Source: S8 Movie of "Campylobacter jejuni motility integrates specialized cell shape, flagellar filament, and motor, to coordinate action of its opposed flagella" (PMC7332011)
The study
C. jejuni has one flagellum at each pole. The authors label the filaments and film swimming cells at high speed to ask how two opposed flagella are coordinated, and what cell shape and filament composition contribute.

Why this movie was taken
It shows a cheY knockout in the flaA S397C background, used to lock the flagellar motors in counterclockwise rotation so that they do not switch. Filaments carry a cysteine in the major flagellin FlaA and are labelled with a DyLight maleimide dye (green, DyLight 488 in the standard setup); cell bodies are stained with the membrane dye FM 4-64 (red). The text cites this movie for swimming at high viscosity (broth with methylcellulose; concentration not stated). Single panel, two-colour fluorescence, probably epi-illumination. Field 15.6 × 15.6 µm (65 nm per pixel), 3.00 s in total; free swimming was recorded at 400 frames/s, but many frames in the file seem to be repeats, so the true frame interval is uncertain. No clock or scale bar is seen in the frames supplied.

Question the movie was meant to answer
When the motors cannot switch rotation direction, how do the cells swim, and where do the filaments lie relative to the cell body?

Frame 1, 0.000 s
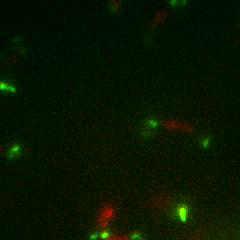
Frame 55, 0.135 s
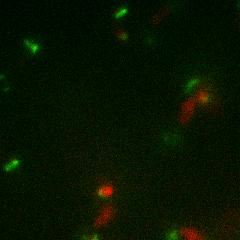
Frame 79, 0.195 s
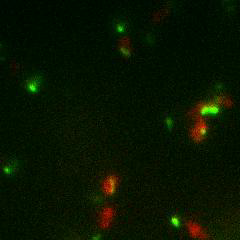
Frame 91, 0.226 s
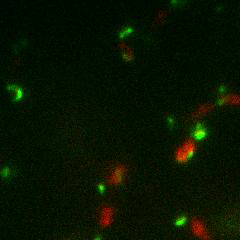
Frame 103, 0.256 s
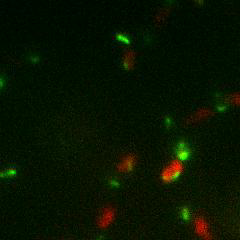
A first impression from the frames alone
Cells with opposed filaments spin in place with one handedness. In the frames: the upper-left cell sweeps its two filaments clockwise at about 4 turns per second for the whole movie. The mid-field cell turns clockwise at about 1 to 2 turns per second, and a dim upper-right cell turns slowly the same way late on. Neither main turner reverses its sense. Established: counterclockwise filaments near a wall roll sideways. Inference: two opposed filaments would roll in opposite lateral directions and turn the cell about its centre, so an opposed-motor stall is converted into handed spinning. Offset thrusts alone should give either handedness. The stall may keep unwrapped cells at a surface.

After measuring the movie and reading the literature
Two-ended bacteria spin in place, all one way
In one movie of a Campylobacter mutant expected to turn its flagella only one way, all three free cells that could be followed spinning on the spot turned clockwise on the screen, and slower swimming neighbours mostly curved the same way, as a nearby surface would cause, but no surface was measured.

What would settle this could not be tested: the height of the cells, the opposite glass, clockwise-locked motors, and whether the file is mirrored. The one replicate of the same genotype is mixed for slow cells. The claim is therefore narrow.

Campylobacter jejuni has one flagellum at each pole. If both filaments point outward and both motors turn counterclockwise, their thrusts should oppose. In this movie, 3 of 3 free cells that could be measured turning on the spot turn clockwise on the screen. The upper-left cell makes 11.1 turns in 3 s without reversal, about a centre that wanders by nearly a micrometre, so it is not held at a point. The mid-field cell turns clockwise in all five tracked stretches, one with a long body in plane and a filament beyond each pole. The upper-right cell creeps clockwise from early in the movie. Repeated frames do not explain this.

Three cells agreeing is weak alone. Swimmers add evidence: at 8-20 um/s, 15 paths bend clockwise and 1 counterclockwise; after merging possible duplicates across all speeds, 12 against 1. The bias weakens to 13 against 5 (p=0.096) at a looser detection threshold and is absent in the few fast cells, 1 against 2. In S21, also cheY, paths bend 19 against 5, or 14 against 5 (p=0.064) at the looser threshold. Its slow turning cells split 3 clockwise, 2 counterclockwise, one of the latter unmistakable. Movies with working cheY show no clockwise bias, at unknown surfaces.

A wall would explain spinners and swimmers together. Counterclockwise left-handed filaments give clockwise circles near glass, seen from the fluid. With a filament at each end, the sideways forces would form a couple and spin the cell in the same sense. That step is inference. Moreover, an unmirrored view of the near coverslip should show counterclockwise turning, so far glass, an air interface or mirroring is required. An offset-thrust couple away from walls remains the main rival, and S21 speaks for it.

The passages read from the source paper do not report spinning; they call the non-cancelling of outward filaments a mystery, and a reviewer asked whether the motors turn oppositely. Figs 1 and 3 were opened and show neither cheY nor spinning. The nearest known work reads motor sense from circling H. pylori; torque-driven turning of discs near glass is also known. What remains new is one-handed spinning of free two-ended cells, in one movie: a new case of a known kind, mechanism untested.

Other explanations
1) Offset-thrust couple away from a wall, about 20%: predicts either sense. For: the CCW slow cells in S21, and only 3 spinners in S8. Against: swimmer bias in both cheY movies.
2) Tilted cell precessing (cone seen end-on), about 8%: the upper-left body is short and one filament dim, the mid cell is tilted at times. Against: full length body with both filaments turning in plane, frames about 109-230.
3) Tethering, about 7%: against for upper-left and mid cells, whose centres wander; not excluded for the fixed lower-left body, which is not counted.
4) Background flow, about 3%: neighbours turn at 3.7, about 1 and 0.3 turns/s; flow was not measured directly.
5) Repeats or aliasing, about 1%: no repeats; the turn per 5-ms frame is under 10 deg. Mirroring would change the sign, not the agreement.

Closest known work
PMC7834020 (H. pylori; opened, passages), the nearest: same wall rule, circle sense used to read motor sense; one-ended travelling cells, no spinning in place.
PMC4438609 (E. coli simulations; opened, passages): CW at no-slip, CCW at slip surfaces; not two-ended.
PMC13086583 (E. coli; opened, passages): torque dipole turns symmetric discs CW near glass; a disc turns, not the cell.
PMC6158295 (H. suis; opened, passages): two-ended cells with both bundles extended swim slowly; cites Magnetospirillum tumbling in place; no one-handed spin in the passages read.
Left as new: sustained one-handed spinning of free two-ended cells, 3 cells in one movie, in a limited search.

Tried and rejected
Repeated frames: none among those decoded. Automatic filament tracking of the upper-right cell gave -0.32 turn overall because it jumped to crossing swimmers early (-1.4 and -2.2 turns/s in the first two bins); the kymograph was used instead. Another S8 axis track that read CCW (frames 345-453, -107 deg) had a fit residual of 59 deg and was dropped. A CCW band at lower right, 1.55-1.95 s, is a travelling swimmer. Speed v signed turn rate shows no correlation (Spearman -0.07 in S8, 0.13 in S21). First-draft statement that the single S8 CCW axis track was a poor fit was wrong: it is a fast swimmer. S21 tracks at -244 and -94 deg are travelling cells whose axis was misread. Filament rotation rate was not measured (could alias at the decoded rate).

